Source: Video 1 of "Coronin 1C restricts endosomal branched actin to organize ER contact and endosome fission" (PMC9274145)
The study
The authors film late endosomes in live cultured cells to learn how branched actin and the proteins that regulate it are arranged on endosome buds, the membrane extensions into which cargo for recycling is sorted. They also ask how this arrangement relates to contact with the endoplasmic reticulum and to bud fission.

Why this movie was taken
It is part of the basic description of marker positions in cells with no depletion or drug. A COS-7 cell (monkey kidney line) expresses GFP-Rab7 (shown magenta, labels late endosomes) and mCherry-FAM21 (shown green, a component of the WASH complex, which activates the actin nucleator ARP2/3). Overlap looks white. Live spinning disk confocal imaging, one image every 2 s, played at 2 images per second. Single panel, a magnified region of one cell; scale bar 1 µm. No clock is printed. Arrows that appear were added by the authors, and many file frames repeat.

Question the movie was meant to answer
Where does FAM21 lie on a late endosome and its bud, and how is its signal distributed before, during and after bud fission?

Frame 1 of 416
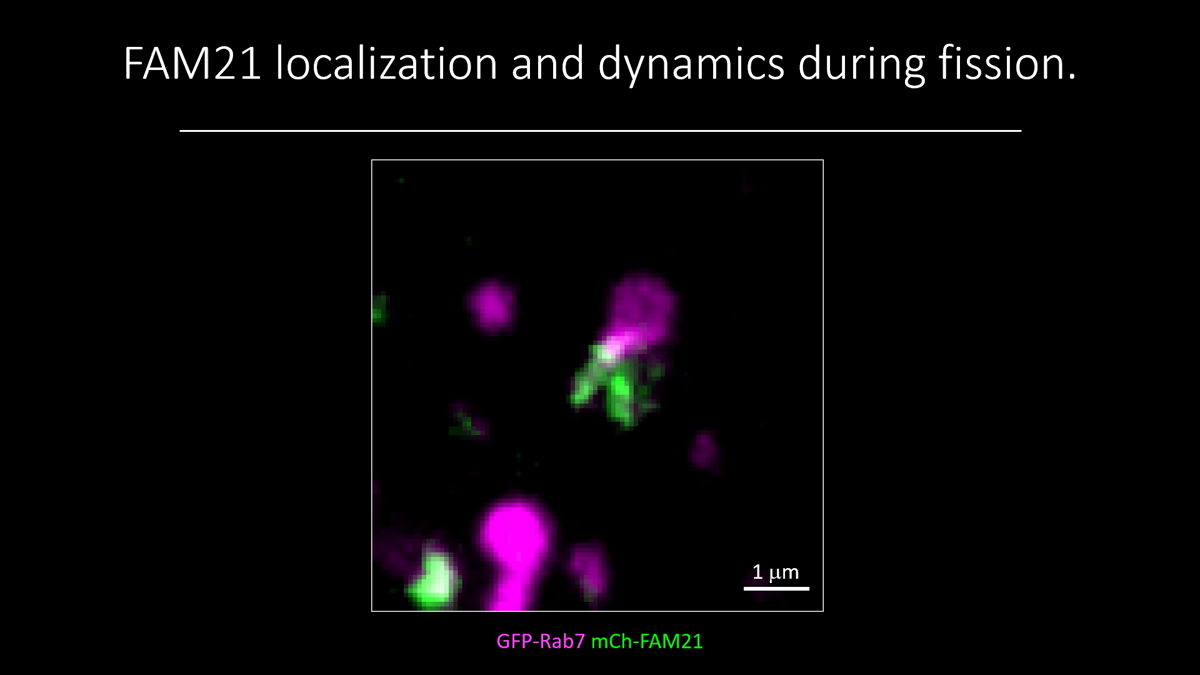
Late endosomes sort cargo as they mature: some proteins stay in the vacuole for degradation, while others enter membrane buds that pinch off and carry them back to the Golgi or plasma membrane. GFP-Rab7, a GTPase on the late endosomal membrane, marks the compartment. FAM21 belongs to the WASH complex; in other work its long tail binds retromer, bringing WASH to sorting domains where it activates ARP2/3 to build branched actin. That actin is thought to stabilize the domain and help shape or cut the bud, often where the ER touches its neck. The movie asks where FAM21 sits on the bud and which membrane keeps it at fission.

The endosome in the upper half of the field is already polarized. Its vacuole, about 1 µm across, carries Rab7 but almost no FAM21, and it tapers to one end where the two markers overlap most strongly. From there FAM21 continues into two finger-like extensions with little Rab7, probably tubular buds, though separate carriers lying against the endosome would look similar. FAM21 is not a general coat: several Rab7 compartments lack it, including the brightest, which has a thick stalk, while another compartment near the edge is rich in both. No fission can be judged yet.

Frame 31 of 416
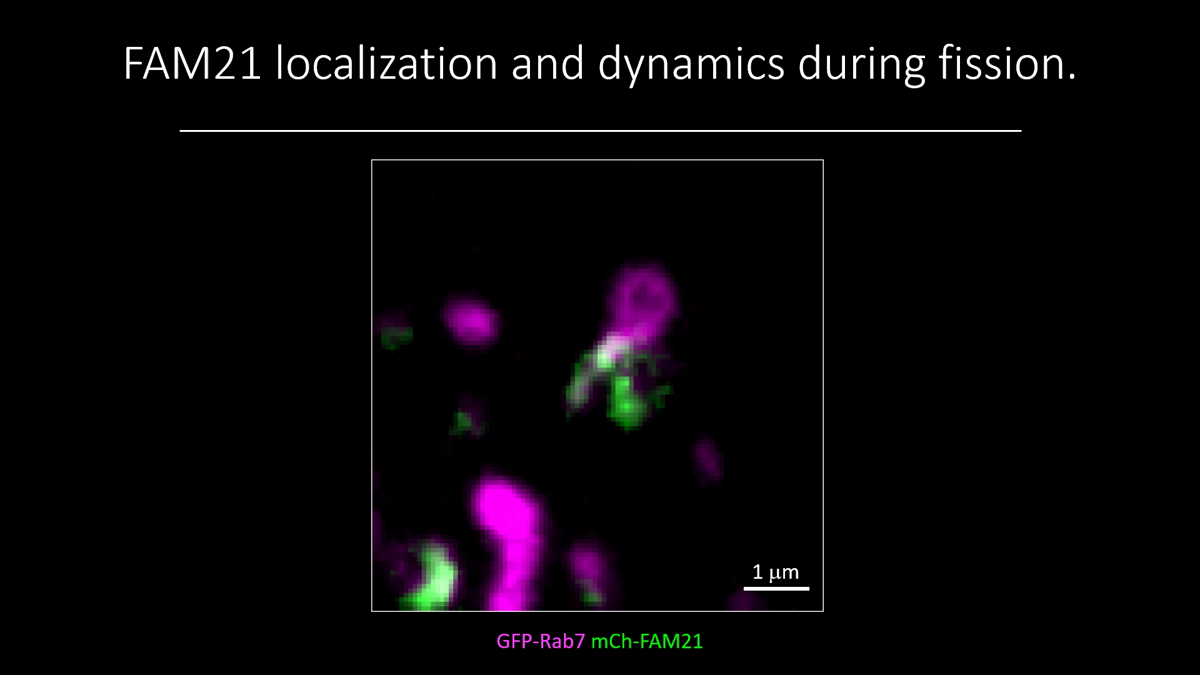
The endosome holds its FAM21 domain in place while the membrane around it flexes, so the sorting site looks like a stable platform and no bud has clearly left. Rab7 now outlines the vacuole around a dimmer lumen, and FAM21 stays excluded from most of that membrane. Overlap persists at the tapered end, where WASH is probably maintaining branched actin, although actin itself is not labelled. The thinner extension bends yet still runs into this domain and carries some Rab7, which strengthens its reading as a tubular bud. The second, mostly FAM21, stays beside it with a broader tip, but its attachment remains unresolved.

The same polarity shows elsewhere: FAM21 forms a crescent beside faint Rab7 in the compartment near the edge, and a patch at one end of a small endosome I had counted as lacking it. The brightest Rab7 compartment bends and shifts with its stalk, still without visible FAM21, so tubular shape alone does not imply a WASH domain.

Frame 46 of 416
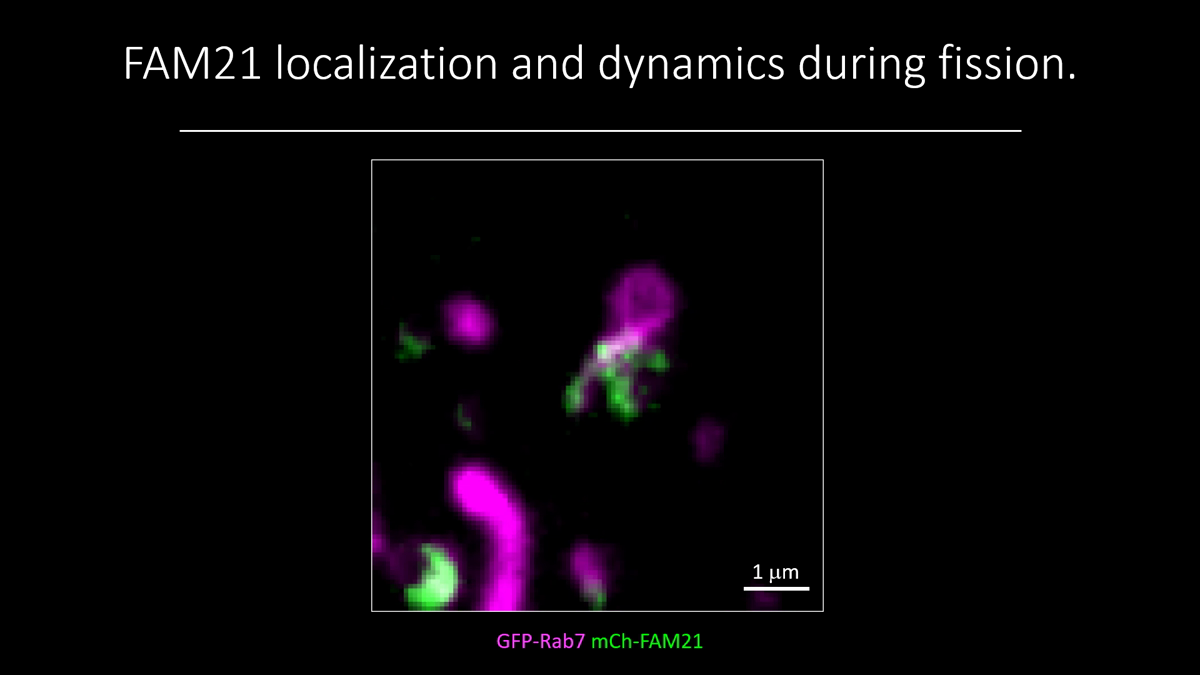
FAM21 on the thinner bud now looks uneven: it stays strong at the tapered end of the endosome and gathers at the bud's tip, while the stalk between is thin and carries weaker FAM21 with some Rab7. The stalk is still continuous, so the bud has not been cut. Two FAM21 pools, one at the base and one at the tip, would be a way for both membranes to keep some of the marker if the stalk broke, but a single image could also reflect the tube bending out of focus.

The second extension narrows and now appears to run up into the same overlap domain, which favours its being another tubule over a carrier lying alongside. A small FAM21 spot also stands out on a short side arm, so this one domain may support several buds. The vacuole remains largely free of FAM21. Nearby, the FAM21 crescent holds its place, and the brightest Rab7 tubule lengthens into view and curves, still without FAM21.

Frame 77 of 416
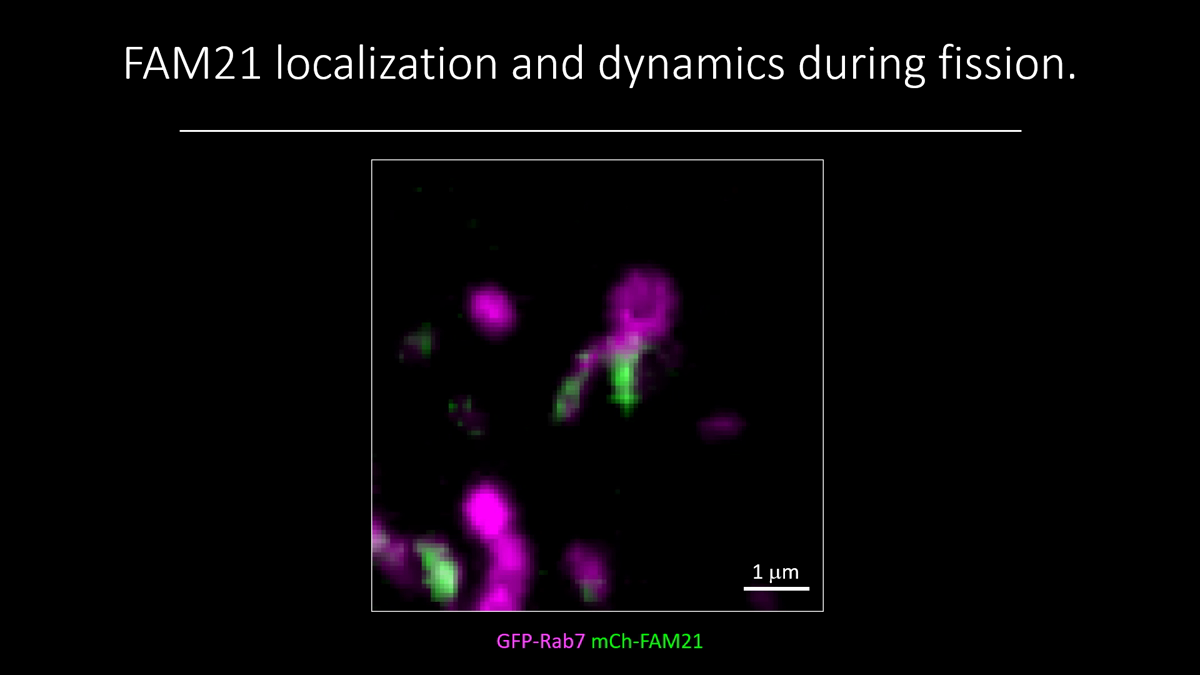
FAM21 is redistributing along buds that stay attached, so the WASH domain looks less like a fixed platform than I suggested. Over a few seconds, the strong overlap at the tapered end of the endosome fades and the thinner bud stretches outward. Its stalk is now mostly Rab7 with a small FAM21 spot partway along, while FAM21 in its head brightens, then dims. Rab7 still links the head to the vacuole, so this is not fission. FAM21 probably exchanges with the cytosol or slides along the membrane as the tube is pulled, perhaps by a microtubule motor, although focus shifts could add to the dimming.

The second bud has straightened into a compact FAM21 finger rooted at the vacuole's base, strengthening its reading as a tubule. FAM21 on the side arm was short-lived, which weakens the case for a third bud.

The brightest Rab7 tubule now narrows behind a rounded end without visible FAM21; whether this is a constriction or a bend is unclear.

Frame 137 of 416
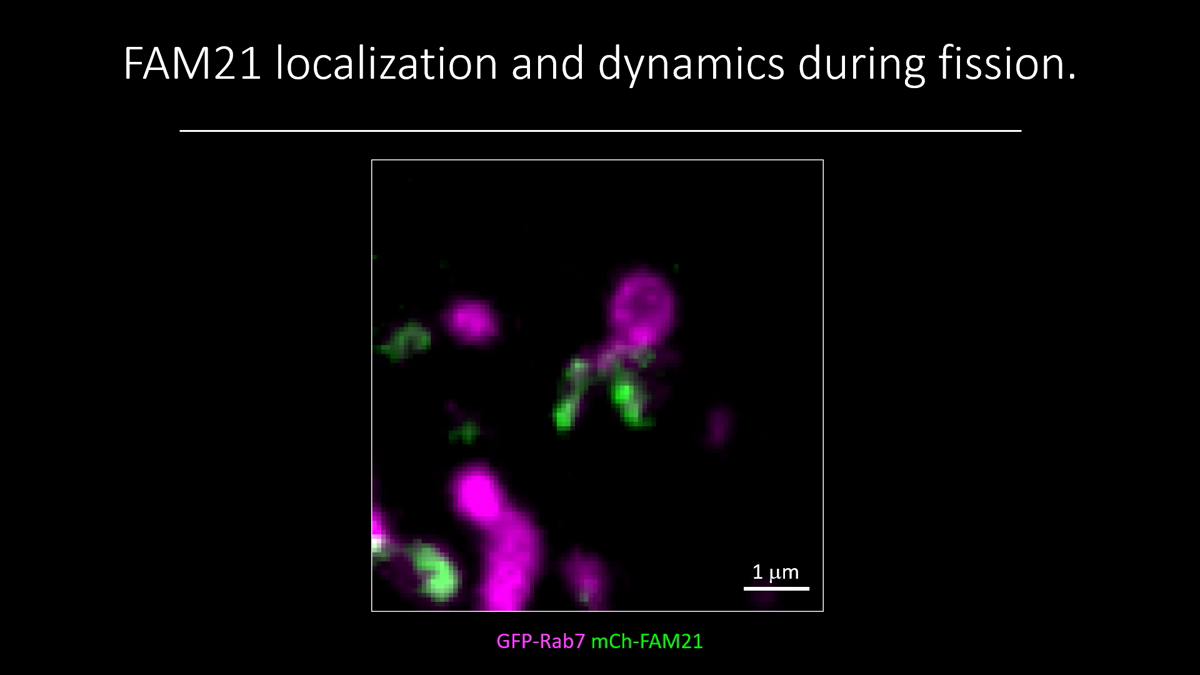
FAM21 spreads back along the thinner bud without the bud leaving, so WASH probably exchanges or slides along the tubule instead of staying at its tip. Over 8 s, FAM21 extends from the head up the formerly Rab7-rich stalk until it runs almost evenly from tip to vacuole, then resolves into a strong tip and a weaker patch at the bend nearest the vacuole. Between that bend and the endosome's base, the link loses about half or more of its FAM21 while its Rab7 falls only slightly. The marker is therefore clearing from a stretch of tube whose membrane is still continuous. The bud has not lengthened and its head has not moved away, so there is no clear sign yet that the neck is thinning.

The second bud tilts at the end of the interval, and its junction with the base dims while FAM21 stays strong along its shaft. FAM21 at the base recovers and fades again, so its loss there is not by itself a sign of fission. FAM21 flares on the side arm for one image and fades again, so it visits this arm without building a lasting bud there.

The brightest Rab7 tubule stays continuous and its narrowing relaxes, favouring a bend over a constriction.

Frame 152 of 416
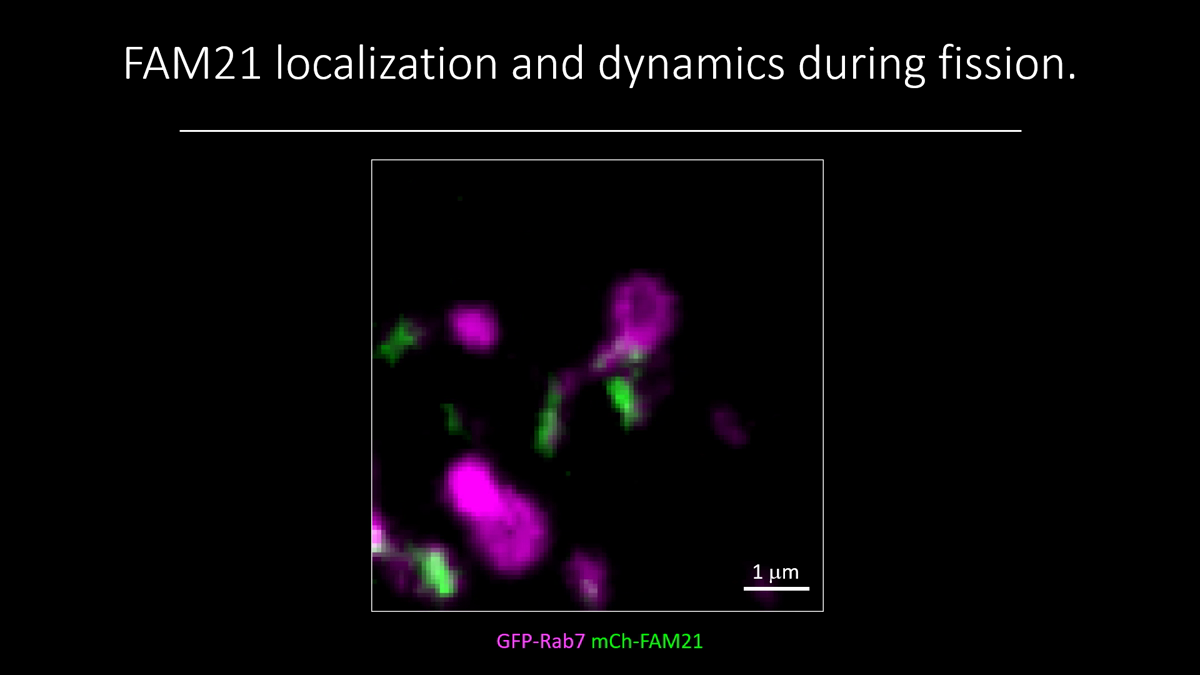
The thinner bud is being drawn farther from its vacuole, and FAM21 now sits on both sides of a stretched neck. In 2 s the tubule lengthens by roughly half a micron and FAM21 leaves the bend, lining the head as one elongated patch. FAM21 also returns at the vacuole's base and on the first part of the stalk, overlapping Rab7. Between the two pools lies about half a micron of stalk with no detectable FAM21; its Rab7 has dropped to about half but is still traceable, so fission has not happened. If the tube broke here, both membranes would probably keep some FAM21. A motor pulling against an anchored base could cause the stretch, though no motor is labelled.

The second bud keeps strong FAM21 in its shaft, and only a weaker FAM21 trace reaches the base. Weak Rab7 continues without a break from the base into this bud, however, so it is probably still attached.

The brightest Rab7 structure rounds up into a broad body with a dimmer interior against its bright lobe. I was probably wrong to call it a tubule; it may be a deformed vacuole or two touching endosomes.

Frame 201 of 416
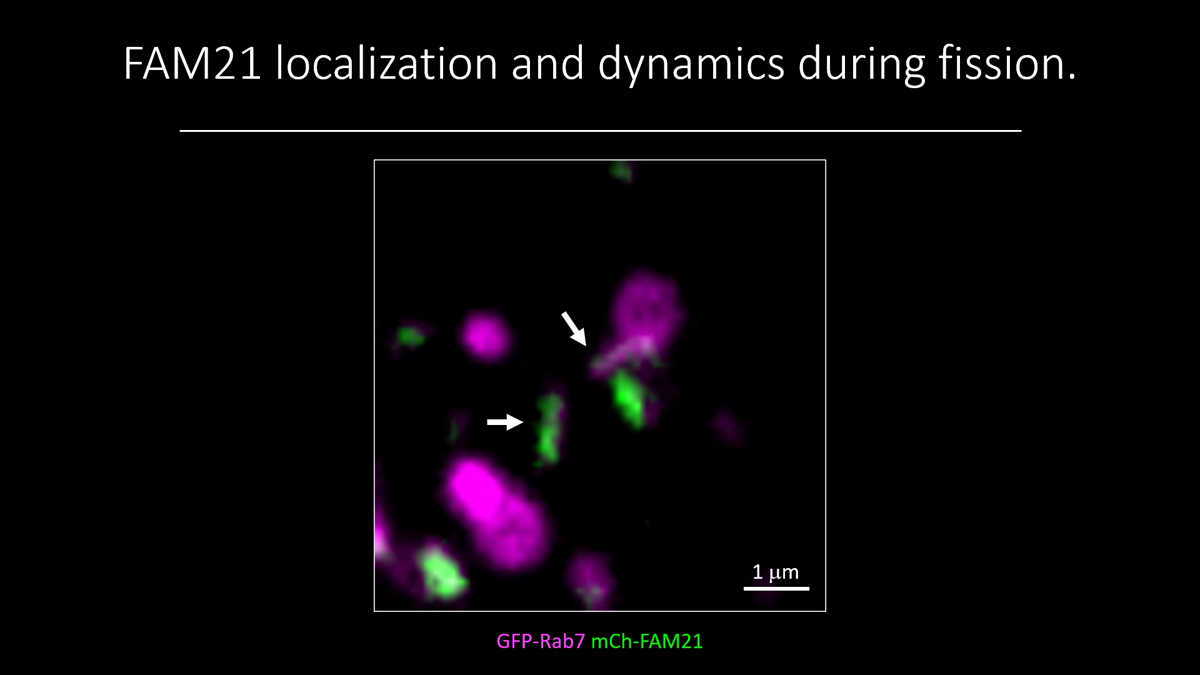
The thinner bud has now apparently been cut from its endosome, and FAM21 remains on both products. Within one 2 s step, the faint Rab7 stalk that bridged them is replaced by a dark gap of about 0.4 µm. On the vacuole side a stub of about 0.6 µm remains, with Rab7 and weaker FAM21 overlapping along its length. The detached bud, about 1.2 µm long, keeps strong FAM21 and the same weak Rab7 its head carried before the cut, roughly a third of the vacuole's. The authors' arrows mark these two ends.

The break fell in the stretched neck between the two FAM21 pools, where FAM21 was already undetectable, so both membranes inherit the marker. That need not mean both keep building branched actin: in companion movies from this study, ARP3 and actin stay on the vacuole side and the departing bud carries none visible. What cut the neck is not visible; in other work ER contact controls such fission, and loss of WASH or FAM21 did not prevent it (reviewed in PMC10243584). The bud has barely moved from where its head lay, so a neck too thin or out of focus to detect remains possible until it drifts away.

The second bud keeps its FAM21 and lies against the endosome's base, and the vacuole still largely excludes the marker.

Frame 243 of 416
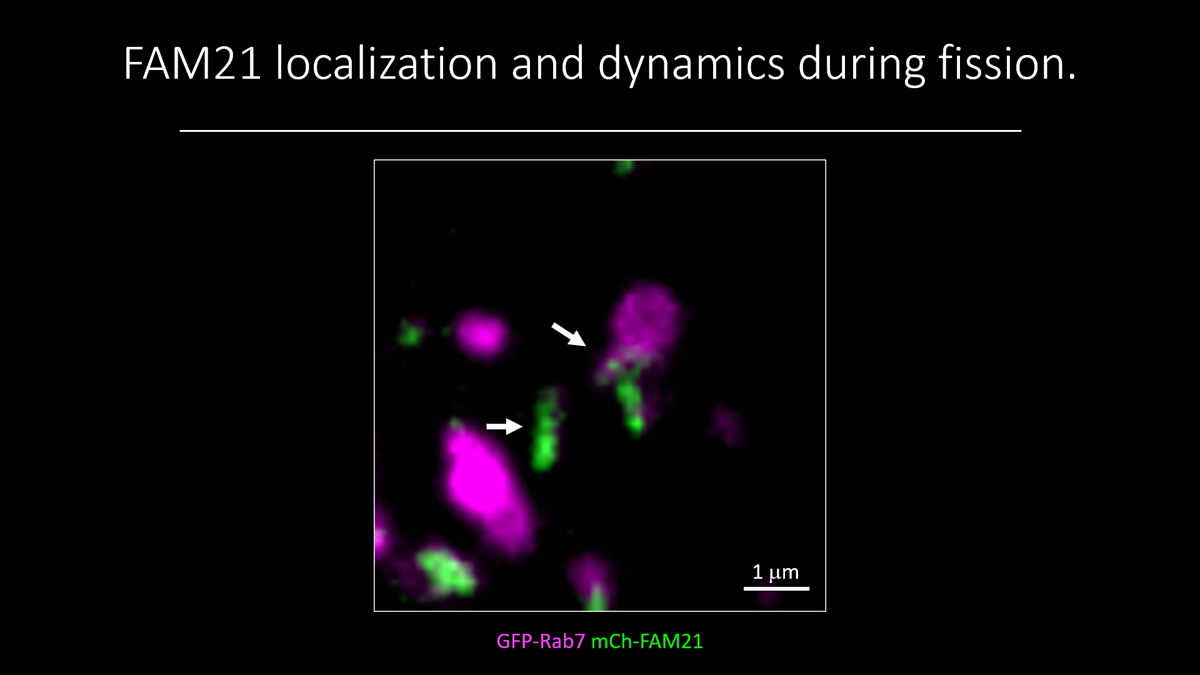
The cut appears to hold: the gap between bud and endosome stays dark and both products keep FAM21, which strengthens the reading of fission over a brief loss of focus. On the vacuole side, the stub shortens from about 0.6 to 0.5 µm, and its even overlap of Rab7 and FAM21 has broken into small FAM21 patches. It may be relaxing back into the vacuole now that the pull on it is released. The free bud stays about 1.3 µm long with little net movement, so it has not yet been carried off. Its FAM21 brightens, strongest at the end away from the break and weaker at the end facing it, while weak Rab7 runs along the bud.

The second bud narrows and loses some FAM21, and a FAM21 strand now joins its shaft to the endosome's base, favouring a bud that is still attached.

FAM21 also strengthens at one end of the small Rab7 endosome that carried a patch there earlier. The brightest Rab7 structure becomes spindle-shaped, with a faint FAM21 spot at its tip, so it may not lack a WASH domain entirely.

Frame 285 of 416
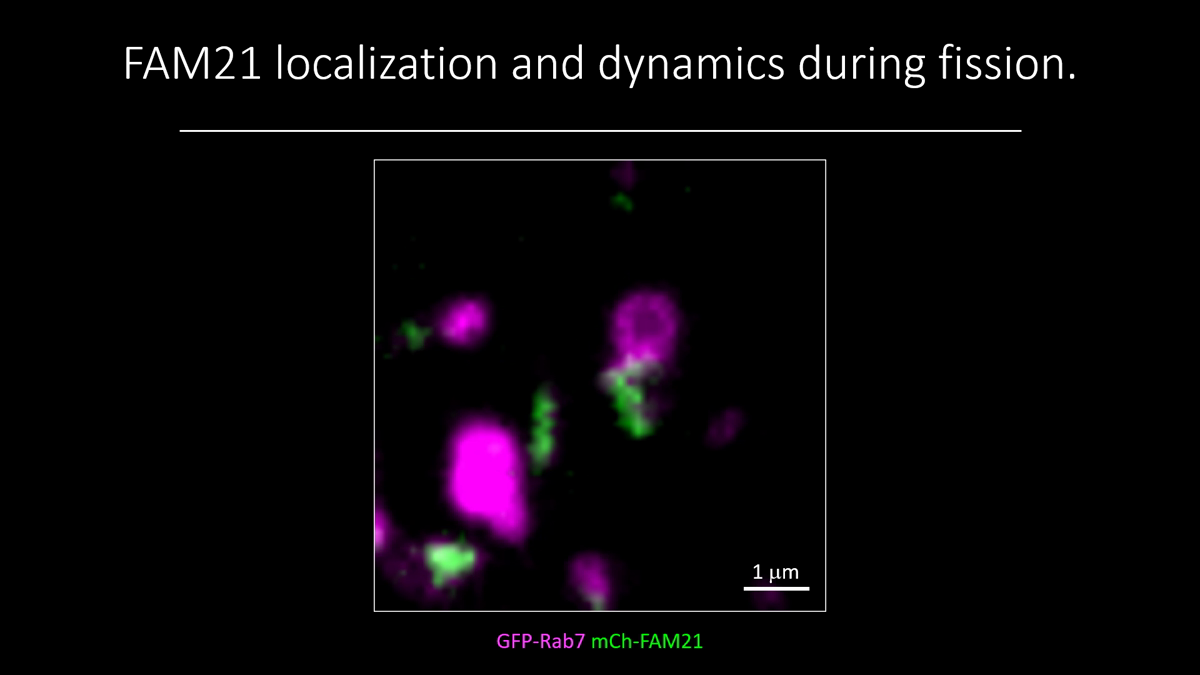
The vacuole rebuilds its FAM21 domain at the base of the leftover stub, while the cut bud keeps its own FAM21. In one 2 s step, FAM21 at the base rises by about 40%, and its scattered patches give way to a compact band overlapping Rab7 that ends in a small knob at the stub. The stub itself hardly shortens further, so this is mainly the marker regathering on membrane the vacuole kept, probably by fresh recruitment of WASH or by sliding along the surface, more than absorption of the stub. The vacuole shows Rab7 outlining a dimmer lumen, with FAM21 still excluded.

The gap stays dark, further supporting fission. The free bud has barely moved; its FAM21 is dimmer and more evenly spread, no longer concentrated at the far end. WASH may be redistributing or starting to leave, though one step cannot separate this from a focus change.

The second bud broadens and joins the base band, so it is probably still attached and the domain can support another bud after one leaves.

The FAM21 spot on the brightest Rab7 structure is gone, so I gave it too much weight.

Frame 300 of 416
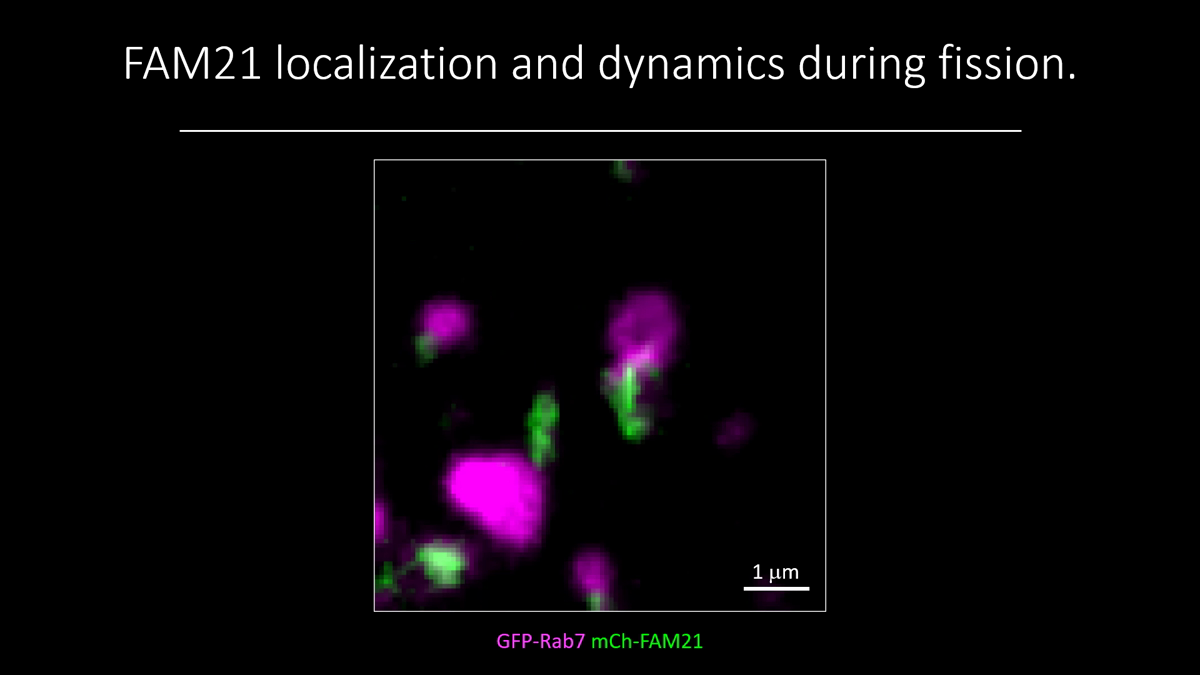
The free bud keeps its FAM21 after fission, so WASH is not rapidly shed once the neck is cut. Over 2 s the bud becomes slightly shorter and broader, with FAM21 in two uneven lobes and weak Rab7, about a third of the vacuole's. Its FAM21 signal recovers, which weakens my suggestion that WASH was starting to leave. The bud could be rounding up as tension relaxes, or tilting. It still has not travelled, and its lower end now meets the reshaped brightest Rab7 structure; this contact is no evidence of fusion.

On the vacuole side, FAM21 runs from the second bud's shaft straight into the base, strengthening the case for attachment. The base gains FAM21 again, but as a continuation of this shaft beneath a Rab7-rich cap instead of the compact band, so the domain keeps rearranging as it recovers. The leftover knob persists with weak FAM21.

A second small Rab7 endosome, near the edge, drifts up against a FAM21 patch that had lain beside it, clearly apart, for most of the movie, so this looks like neighbours meeting. A thin FAM21 strand leaves the crescent compartment, possibly another tubule.

